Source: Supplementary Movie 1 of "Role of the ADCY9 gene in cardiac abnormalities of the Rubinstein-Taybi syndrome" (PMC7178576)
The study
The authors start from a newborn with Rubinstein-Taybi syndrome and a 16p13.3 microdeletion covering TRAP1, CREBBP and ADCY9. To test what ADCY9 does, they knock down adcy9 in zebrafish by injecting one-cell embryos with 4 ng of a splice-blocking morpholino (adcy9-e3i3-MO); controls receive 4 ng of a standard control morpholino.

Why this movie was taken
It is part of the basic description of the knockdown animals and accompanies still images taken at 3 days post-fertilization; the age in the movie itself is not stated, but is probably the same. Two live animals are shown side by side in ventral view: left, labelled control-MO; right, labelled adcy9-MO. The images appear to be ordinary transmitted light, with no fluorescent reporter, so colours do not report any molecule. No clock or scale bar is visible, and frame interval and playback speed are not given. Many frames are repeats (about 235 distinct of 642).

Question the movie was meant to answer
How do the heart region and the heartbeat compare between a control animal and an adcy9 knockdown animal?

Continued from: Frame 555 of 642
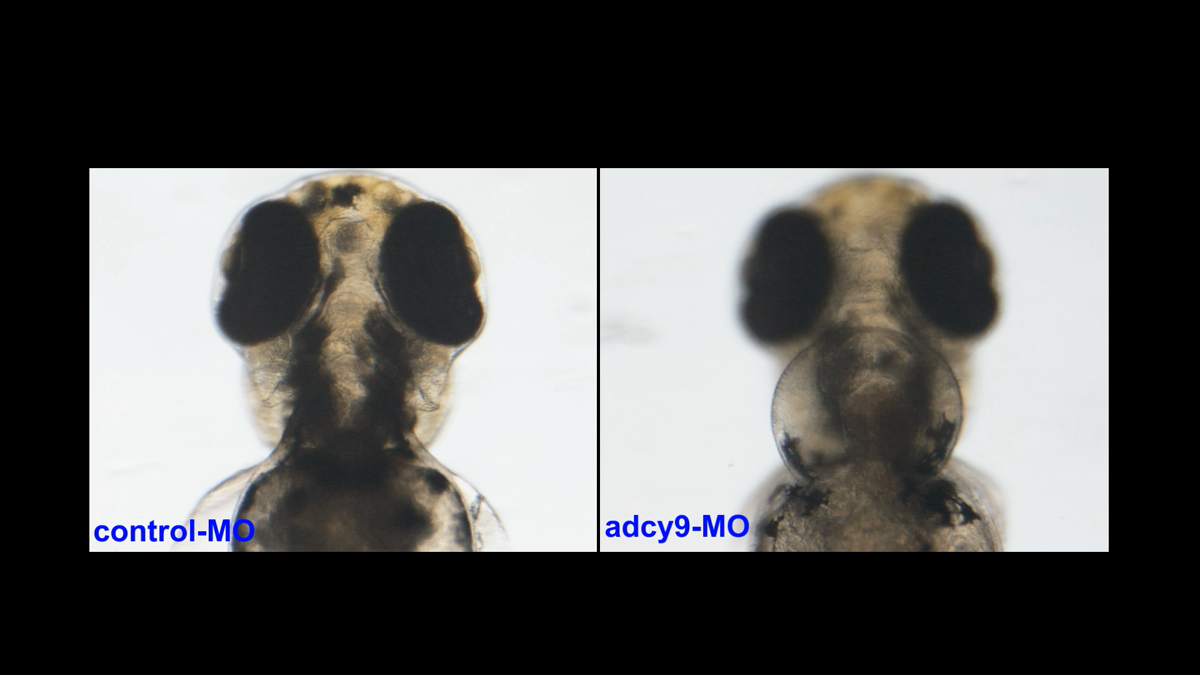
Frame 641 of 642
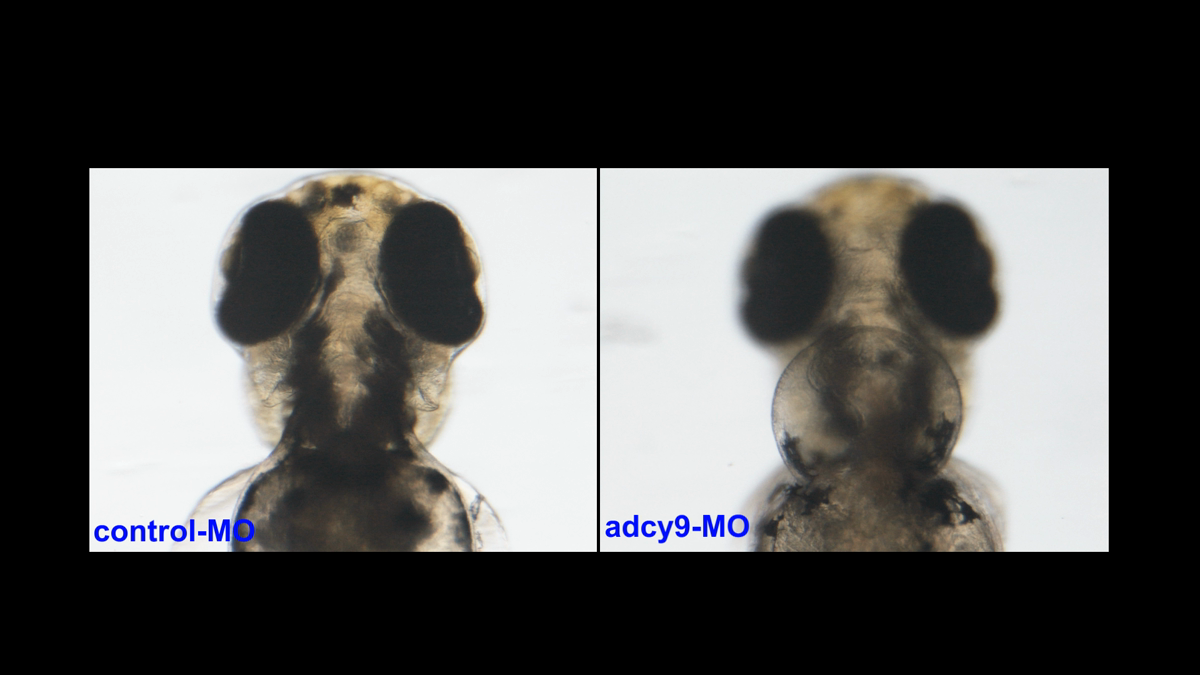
The morphant's probable atrium is contracting as the movie ends. Its broad, brown chamber has narrowed and paled, most clearly at the front, while the probable ventricle on the animal's right bulges and shows its thin outer wall. A curved, double-edged fold now lies where the two chambers meet, perhaps the atrioventricular junction or simply overlapping walls. Brown colour has returned over the front yolk, so some blood may again be pushed backward.

In the preceding beat the pale front of the atrium filled and rounded over several steps as the ventricle shrank, then emptied in about one step: brief contraction and longer refilling, as before.

Two differences between the animals have persisted. The morphant has pericardial oedema around a heart that still beats in sequence, and that heart beats more slowly, about 16 movie frames per beat against about 12 for the control. This comparison assumes that both sides play at the same speed. The control's midline strip narrows slightly, showing movement but no measurable stroke. A single animal cannot separate loss of ADCY9-made cAMP from secondary effects of oedema or morpholino toxicity; either could slow a heart.

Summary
The zebrafish heart fills from veins at the yolk. The atrium contracts first and loads the ventricle, which then ejects blood headward. The control's heart stays compact and mostly hidden by pigmented tissue, with subtle midline movement from frame 5 onward that recurs about every 11.8 frames, about 54 cycles in all. The adcy9 morphant's heart beats inside a severely distended, clear pericardial sac that neither visibly grows nor drains from frame 1 to 641. Its chambers, identified tentatively from frame 129, alternate. The probable atrium narrows abruptly from its yolk-side edge as the probable ventricle, on the animal's right, bulges (frames 1, 449 and 641; frame 337 catches the onset). The atrium then widens near the yolk behind a pale front (frame 9), and its front border fills and rounds out over several steps (frames 13 and 17). This cycle recurs about every 15.9 frames, about 40 times, without visible arrest or decline. Pacemaking, conduction and contraction therefore persist despite the oedema, but at a slower rhythm than the control's. Without a time scale, these counts give no beats per minute.

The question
Largely answered for these two animals. The heart regions clearly differ: the morphant has massive pericardial oedema and an exposed heart, whereas the control shows no visible oedema (any frame; frames 1 and 641 show it persists). The morphant beats repeatedly with two-chamber alternation (frames 1, 13, 129, 449 and 641), so knockdown did not stop its heart. Its rate is about three quarters of the control's, both early and late in the movie, and the study's side view gives nearly the same periods (11.7 and 15.6 frames). The ratio assumes that both sides were recorded and played at the same speed. Only about three distinct images per control beat and four per morphant beat are available, so undersampling of a faster beat is unlikely but not excluded. A slower heart fits the modest bradycardia of mice lacking ADCY9 (PMC5514062), but the oedema or morpholino toxicity could also slow it. The control's chambers are hidden, so weaker contraction or lower output is unproven, and one animal per group cannot show that the rate difference is general or due to lost ADCY9-made cAMP.

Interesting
First, brown colour returns over the front yolk when the morphant's atrium contracts. This may be blood pushed back into the inflow, which would waste part of each stroke, or simply displaced tissue. Confidence is low. Fast imaging of fluorescent red cells and endocardium would show flow and valve closure, with rescue by morpholino-resistant adcy9 mRNA testing specificity.

Second, the oedema is stable while the heart keeps beating and its blood appears contained. Fluid may come from poor venous return or faulty kidney or skin water balance, not only from weak muscle. The stability is clear only over about 40 beats, too short to show slow growth or drainage, and the cause is a guess. Tracer clearance, raised-osmolarity medium and imaging before oedema onset could separate these.

Third, the morphant's pigment cells lie spread along the rear pericardial wall, while the control has broad dark ventral bands. Swelling may have displaced them, since the control in the side view also has a pigment cluster between heart and yolk, or their migration or cAMP-dependent pigment dispersal may differ. Confidence is low because focus and posture differ. Lineage-labelled melanophores followed from early stages, with adcy9 mutants, would test this.

